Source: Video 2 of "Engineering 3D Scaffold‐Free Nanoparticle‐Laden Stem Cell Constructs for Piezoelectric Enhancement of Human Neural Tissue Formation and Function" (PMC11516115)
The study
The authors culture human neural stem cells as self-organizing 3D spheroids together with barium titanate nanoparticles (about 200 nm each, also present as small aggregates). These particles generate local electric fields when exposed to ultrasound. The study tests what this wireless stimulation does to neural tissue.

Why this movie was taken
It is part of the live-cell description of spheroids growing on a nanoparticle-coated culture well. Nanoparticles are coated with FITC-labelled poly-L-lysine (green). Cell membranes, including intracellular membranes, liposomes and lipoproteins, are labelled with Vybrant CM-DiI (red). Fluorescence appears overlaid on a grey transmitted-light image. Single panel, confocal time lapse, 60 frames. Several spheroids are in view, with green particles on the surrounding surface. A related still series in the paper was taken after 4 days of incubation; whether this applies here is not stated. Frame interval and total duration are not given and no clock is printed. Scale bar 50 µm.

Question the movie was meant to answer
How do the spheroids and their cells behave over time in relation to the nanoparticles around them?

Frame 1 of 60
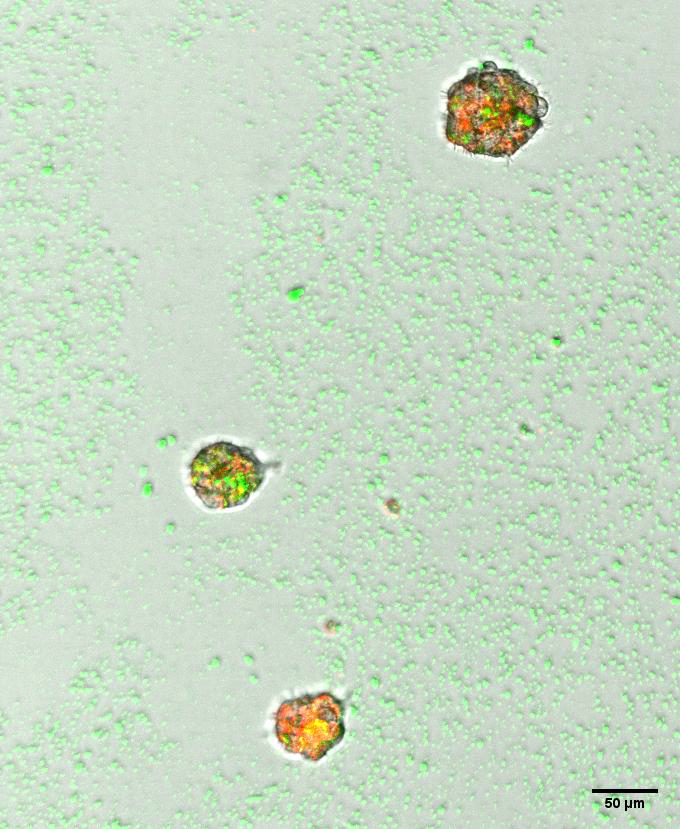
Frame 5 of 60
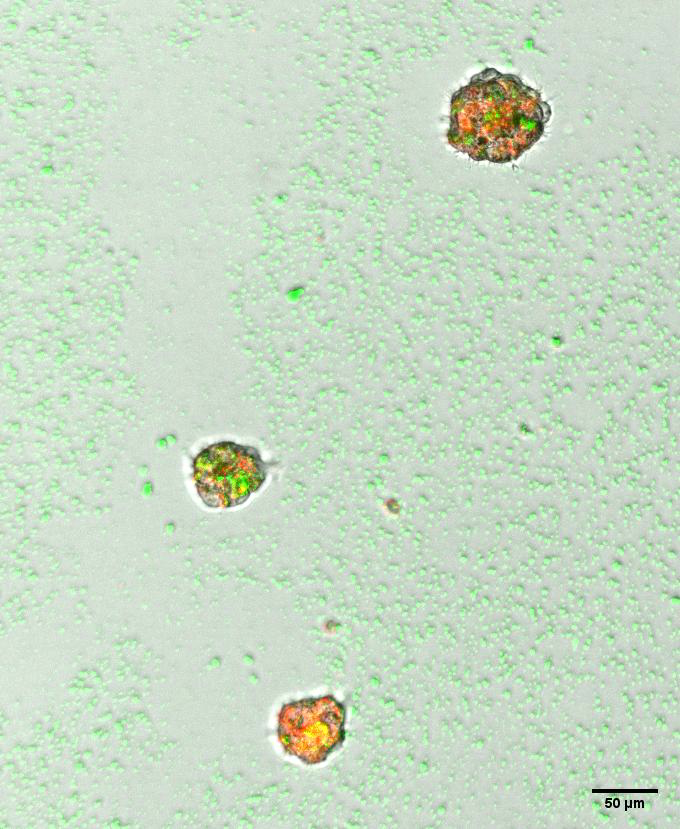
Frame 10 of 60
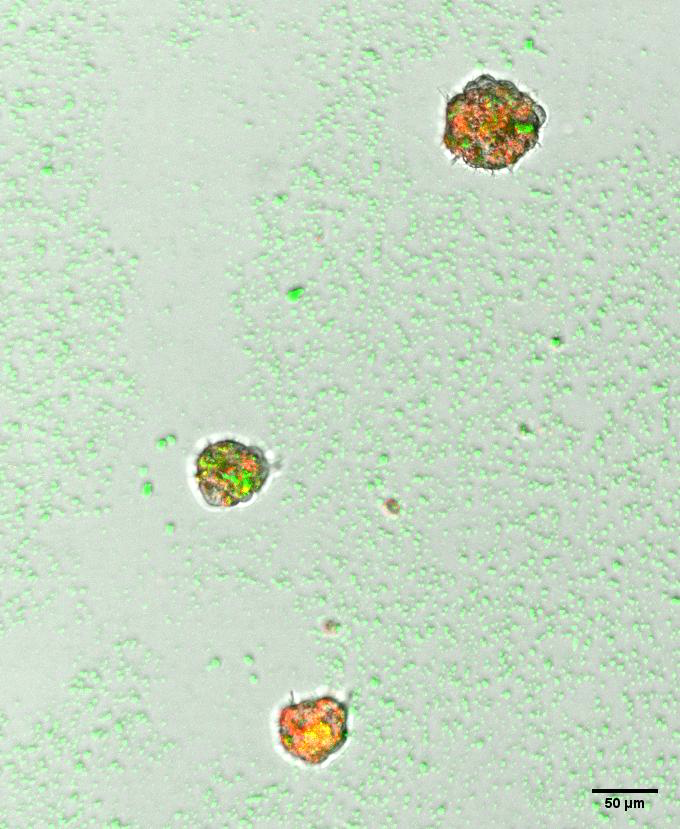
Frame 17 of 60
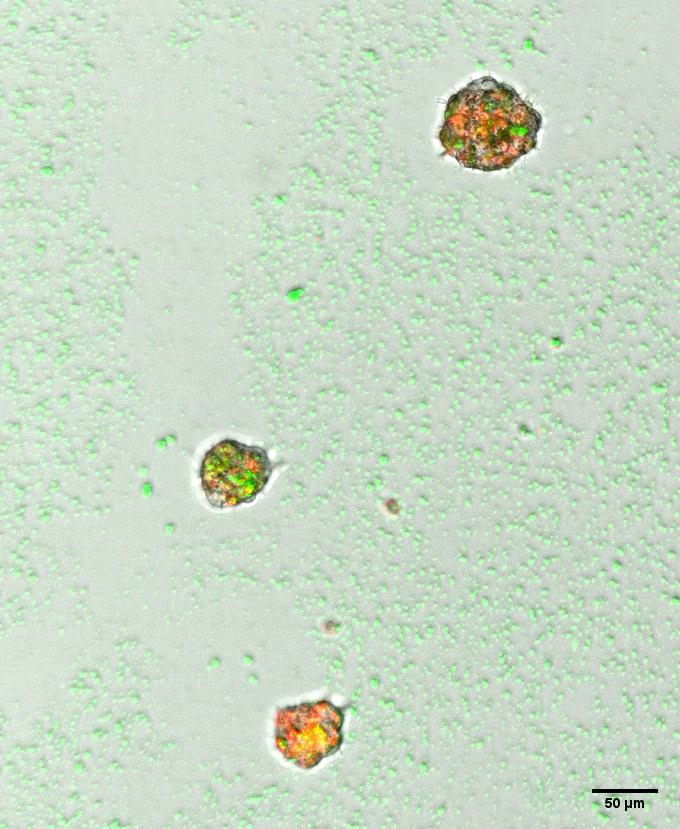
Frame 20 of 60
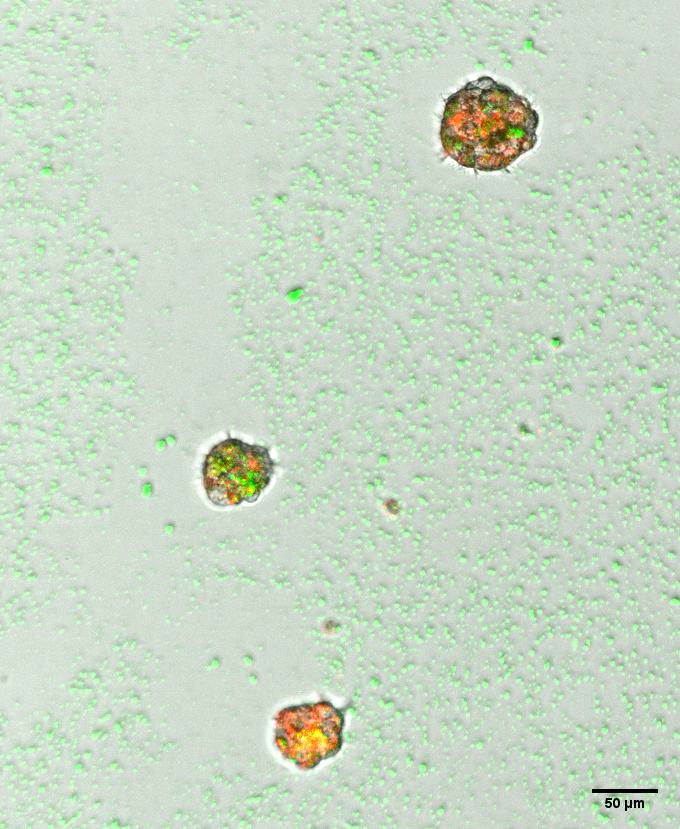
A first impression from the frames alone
Cargo moves from flank to centre while the flank bulge stays at the same side. Seen: the main FITC cluster moves roughly 20 µm inward relative to the body and ends near the centre. A bulge remains on, or returns to, the flank near which the cluster started. Inference: simple rigid rotation should carry a fixed rim landmark along with the cluster, so a stable bulge site favours internal cell movement or sorting. The exception is if the bulge is remade by different cells, or lies close to the rotation axis. This could be inward sorting of particle-loaded cells, but one optical view does not settle it.

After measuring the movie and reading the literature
Particle clump shifts inward as spheroid contents turn
In one of three stem-cell balls a bright nanoparticle clump moves about 20 micrometres from the edge towards the middle, but other contents of that ball turn too and the bump at its edge is made of changing material, so this does not show that particle-loaded cells are sorted inward.

Two things must be said first. The observation rests on one particle clump in one of three spheroids, with no independent movie. And the deciding test, a z-stack or a known optical section thickness, is not available, so rigid turning and internal rearrangement cannot be cleanly separated.

What is seen: the clump moves from 25.5 to 8.7 µm from the spheroid's centre, a net shift of 19.6 µm, at steady brightness. Stage drift is under 2 px and the bare background does not flow. The movement is real.

A protrusion sits at nearly the same angle in 60 of 60 frames, but its material changes. It begins as a clear, almost unstained lobe, flattens, is followed by layered crescents, and ends as a granular, membrane-stained lobe. Red signal there rises from 14 to as much as 52, ending at 32. So the bulge cannot serve as the fixed landmark that the inference needs.

Other contents move too. Of 36 accepted, partly overlapping tracks, 12 move inward by more than 3 px, 17 outward and 7 neither. Outward tracks start at or above the midline; inward ones start below it or on the clump. That is a shared clockwise sweep, not gathering at the centre. A second FITC patch stays peripheral. Selective sorting of loaded cells is therefore unsupported.

Is the sweep rigid? A single three-dimensional rotation with bounded depths fits to 1.42 px, better than permuted motions (2.02-2.15) and random smooth deformations (1.68-1.94), but worse than clean rigid data (0.88-1.00). With a 15-23 µm section it comes near noisier rigid controls; with a section under about 8 µm it fails (2.12-2.65). Also against rigid turning: 5 of 36 tracks miss by over 3 px and two opposite-moving tracks sit at the depth limits, some neighbours converge (26.5 to 13.4 µm), and the outline turns only about 5 degrees. I give near-rigid turning about 50% and non-rigid circulation about 42%. The cause of either is untested. The other two spheroids turn weakly or not steadily.

Video S3 is a crop of this recording and Video S1 a rendered stack. The source passages, Figs 1 and 2 and the supplement describe filopodial sweeping and uptake, not turning or inward transport. Spontaneous rotation of aggregates is known, most closely in intestinal organoids. What remains is a modest new setting and a caution: in one optical view, apparent inward transport may be part of a general sweep of the spheroid's contents.

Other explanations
1. Non-rigid internal circulation or rearrangement, about 42%. For: every measurement listed as against rigid turning; pair (35,14)-(0,14) closes from 26.5 to 13.4 µm and (35,14)-(14,28) from 19.1 to 8.4 µm, while pair (35,14)-(28,28) opens from 11.9 to 17.5 µm. Against: a 15-23 µm section removes most of the misfit; projected distances also change under 3D rotation; tracks have 0.7-4 px forward-backward error.

2. Specific inward sorting of particle-loaded cells, about 6%. For: 1 cluster ends near the centre. Against: tracks do not converge on the centre (12 inward, 17 outward, 7 neutral of 36). All 17 outward tracks start at or above the midline (y of 0 or less), and 10 of the 12 inward tracks start below it; the other 2 are on the cluster. That is a shared sweep, not centre-seeking. The lower-left FITC patch stays peripheral ((-28,28) to (-34,16)). No test comparing loaded with unloaded cells was possible: single cells and nuclei are not labelled.

3. Imaging artefact (drift, splice, bleaching), about 1%. Refocusing was not measured separately.

4. Bulge lying on the rotation axis, about 1%: its material changes.

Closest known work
Nearest, PMC6514079 (opened, passages read): chicken intestinal organoids in Matrigel; rotation was the most frequent movement. Same: whole 3D aggregates turning in time lapse. Differs: epithelial, in gel, no particles. What is left as new is only the setting: one human neural stem cell spheroid with a particle clump as an accidental marker.

PMC9943890 (opened, passages read): rotation of T84 colonies; cites coherent angular motion of mammary acini. Differs: 2D epithelial colonies.

PMC3367915 (opened, passages read): neural stem cells adhering to neurospheres by filopodia or membrane. No rotation of whole neurospheres or particle transport in the passages read.

PMC8795241 (opened, keyword passages only): unlabelled spheroid imaging; nothing relevant found.

Inward transport of microspheres in tumour spheroids is recalled from memory; my searches did not return it, so it is a lead only.

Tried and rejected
Drift, repeated frames and fading were checked and rejected as causes. A first 3D-fit script crashed during its controls and was replaced by a bounded-depth fit. Purely in-plane rigid rotation fails, 6.3 px in the last frame. Only 36 of 101 grid tracks passed the forward-backward test, and many overlap, so they are not 36 independent cells. The 1.8 px control noise was chosen by me to be near the fit, so that comparison shows compatibility only. Rigid-like fits have a free depth per track and so are flexible: random smooth deformations already reach 1.68 px. The flow measure recovered synthetic rotations (0.46 for 0.40 degrees per frame in plane; -0.42 for -0.49 px per frame out of plane). Not run: a non-rigid control inside the 15-23 µm slab; a focus-change test.

